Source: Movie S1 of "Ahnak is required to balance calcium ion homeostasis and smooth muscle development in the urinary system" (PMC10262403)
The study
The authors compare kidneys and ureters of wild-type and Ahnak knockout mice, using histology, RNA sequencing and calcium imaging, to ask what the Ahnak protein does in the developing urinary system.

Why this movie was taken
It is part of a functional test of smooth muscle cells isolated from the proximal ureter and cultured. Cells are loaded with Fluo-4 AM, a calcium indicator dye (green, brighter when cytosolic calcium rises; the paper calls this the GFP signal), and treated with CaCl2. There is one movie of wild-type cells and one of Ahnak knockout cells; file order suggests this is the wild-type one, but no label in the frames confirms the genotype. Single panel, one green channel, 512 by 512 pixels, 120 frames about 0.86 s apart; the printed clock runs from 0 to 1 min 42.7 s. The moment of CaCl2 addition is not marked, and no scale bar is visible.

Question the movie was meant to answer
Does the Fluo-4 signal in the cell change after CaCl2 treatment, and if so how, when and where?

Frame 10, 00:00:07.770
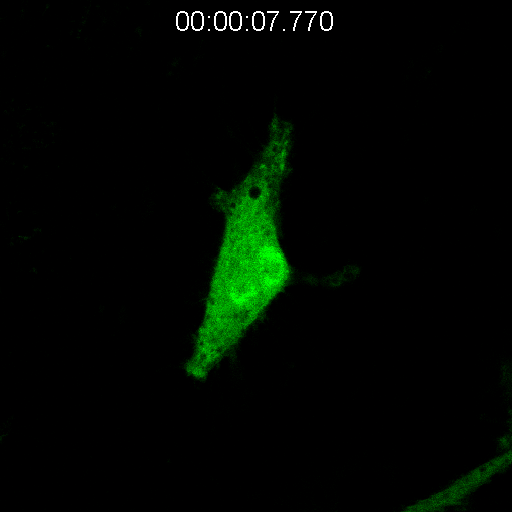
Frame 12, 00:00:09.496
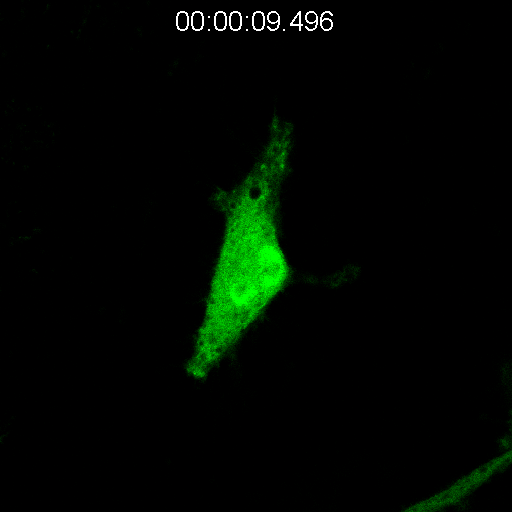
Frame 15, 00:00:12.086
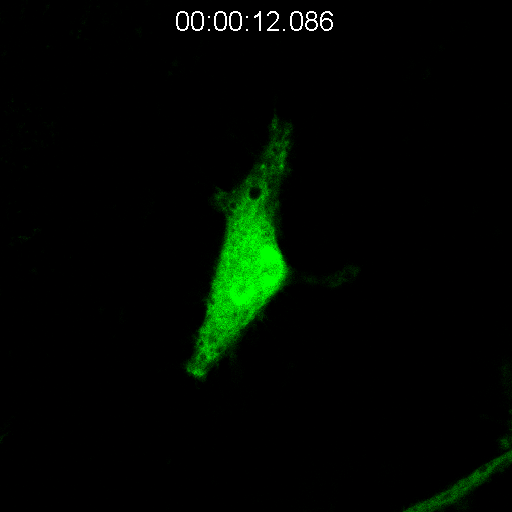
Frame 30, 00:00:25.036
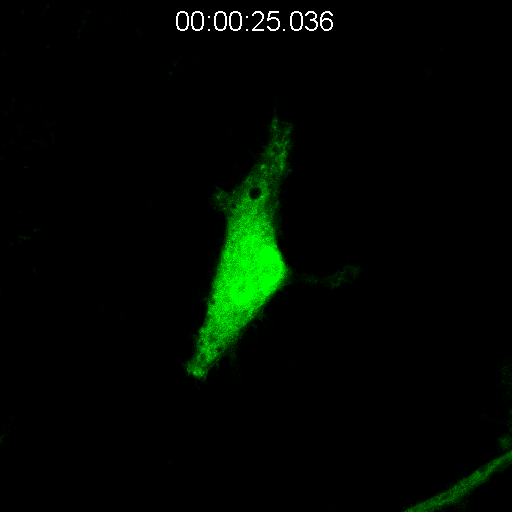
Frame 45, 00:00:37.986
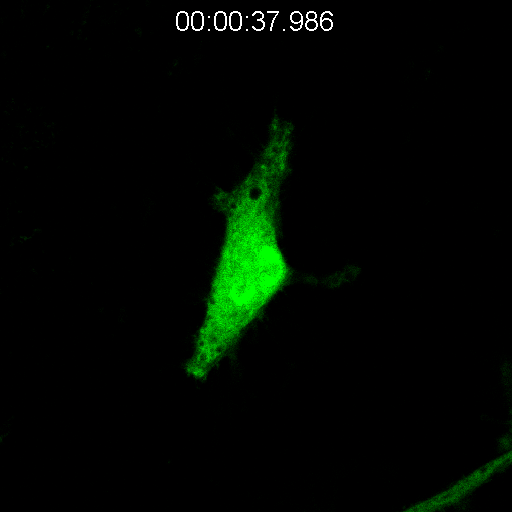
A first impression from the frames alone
Centre and thin flank change in opposite directions along what looks like one shared curve. Seen: the body brightens while the flank fades, and both reverse together. From the notes, the mid-body is nearly 60% up when the flank is at about half, and about 13% up at the end when the flank is back to about nine-tenths. Inference: these two states lie near one straight line, so a single hidden variable could drive both regions. That variable could be focal height or a redistribution of dye and cytoplasm. A calcium rise in well-mixed cytoplasm should raise both regions. The neighbour's core and margins behave alike, and its total signal was roughly kept during the early decline. If this holds, much of the apparent calcium response is not a change in dye brightness per molecule. Any real calcium component would appear as a departure from the curve, most likely between rise and fall.

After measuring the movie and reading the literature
Cell's glow may rise partly because focus shifts
In one movie offered as a calcium response, the thick centre of a cell brightens while its thin edges and fine filaments dim, and the internal patterns of both visible cells change and then return, so a temporary change of the imaged layer probably makes much of the signal, although a calcium rise was not ruled out.

Two limits come first. The recording has no z-stack or calcium-insensitive dye, so a focus shift cannot be separated with certainty from thickening of the cells, and a calcium rise cannot be subtracted. All conclusions rest on two cells in one movie.

If calcium rose throughout well-mixed cytoplasm, Fluo-4 should brighten in thick and thin parts alike. Here the main cell's core gains 49% by about 17 s while its thin right flank falls to 60%, and both then reverse. They follow one line (r = -0.98). Core pixels that never clip take nearly the same path up and down, within about 0.05. The first reader's pattern is therefore real, with limits: the left flank does not recover, and the neighbour shows the opposite change at peak but a looser return.

What could the shared variable be? In 2 of 2 cells the internal pattern changes and returns. Using unclipped pixels, resemblance to the start falls to 0.57 in the main body and about 0.63 in the neighbour, then recovers to 0.92-0.94. Simulated 1.5-fold brightening leaves it at 0.97-0.98. So a different layer, or a rearranged interior, is being imaged. Thin protrusions dim in 8 of 8 sectors around the main cell, and fine contrast of filopodia and debris falls 11-13% and returns. I infer a transient focus shift toward the upper part of the cells, about 70% likely, perhaps from adding solution.

Some measurements go against this. Of 27 small off-cell objects, 19 are dimmer at peak, only 10 clearly, and only 4 end closer to baseline. The cell's top and bottom tip keep their texture (0.93). The body narrows by 3-5 px while its length is unchanged. Thickening of the cells remains possible.

A calcium contribution is also possible. The main core gains more than the neighbour's, and its summed signal rises 19%. A calcium rise with the same timing would lie on the same line. But tips, process and filopodia do not brighten at the peak.

In the one other movie, 2 of 2 measured knockout cells show 16-19% core gains with loosely wandering margins and stable texture, not the tight curve.

The paper reads the response as cytosolic calcium activation and mentions none of this in the parts read. Fig. 5O,P shows this cell; the fourfold sustained trace in Fig. 5S does not match the movie. Axial artefacts in single-colour imaging are well known, so this is a caution about one movie, not new biology.

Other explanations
Calcium-driven thickening or contraction, changing the imaged layer without any microscope focus change: about 18% as main cause. For: these are muscle cells; body width narrows by 3-5 px (58 to 55, 84 to 80, 72 to 67) and partly returns, tips keep their texture, and off-cell objects do not clearly reverse. Against: end-to-end height is unchanged (265 to 264 px); protrusions dim in 8 of 8 sectors; two separated cells change together.
Calcium rise sharing the time course: about 50% to contribute something, about 10% to be the main cause of the pattern. For: main core gains 49% against 18-20% in the neighbour, and the summed signal rises 19%. Against: bottom tip about 1.0, top 0.88, process 0.87-0.90 and filopodia do not brighten at peak. The lack of a loop does not exclude calcium with the same timing.
Clipping as the origin: under 5%; unclipped core pixels also reach 1.49 and the neighbour has none clipped.
Gain change or bleaching: under 2%, because opposite signs occur in one frame and the change reverses.

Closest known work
Nearest, opened: PMC7318612. Axial shifts give false activity in single-plane reporter imaging, corrected with a calcium-insensitive marker. Same principle; differs in being two-photon synapse imaging in awake mice. What is left as new is only that one supplementary movie of this paper shows signs of it.
PMC9518861 (opened): motion changes both calcium-dependent and independent channels; two-channel correction in moving worms.
PMC2763293 (opened): single-wavelength dye signals depend on dye concentration and optical path length; no focus trace shown.
PMC10952556 (opened): review of motion artefacts and ratiometry in contracting hearts; tissue scale.
PMC3967686 (abstract only): Fluo-4 calcium rise with contraction in urethral smooth muscle, relevant to the contraction rival.

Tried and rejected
Debris as a clean focus reference: weakened, because it dims little and does not recover.
Main-core texture including clipped pixels: rejected, because simulated clipping at 2x lowers it equally; replaced by unclipped body pixels.
Unaligned neighbour texture as a loop clock: rejected, because slow drift lowers it late.
First segmentation of the knockout main cell took in background; redone in a check.
A 30 px debris patch was too noisy.
Using the knockout core-margin slope to calibrate the focal effect: rejected, since cell shapes and excursions differ.

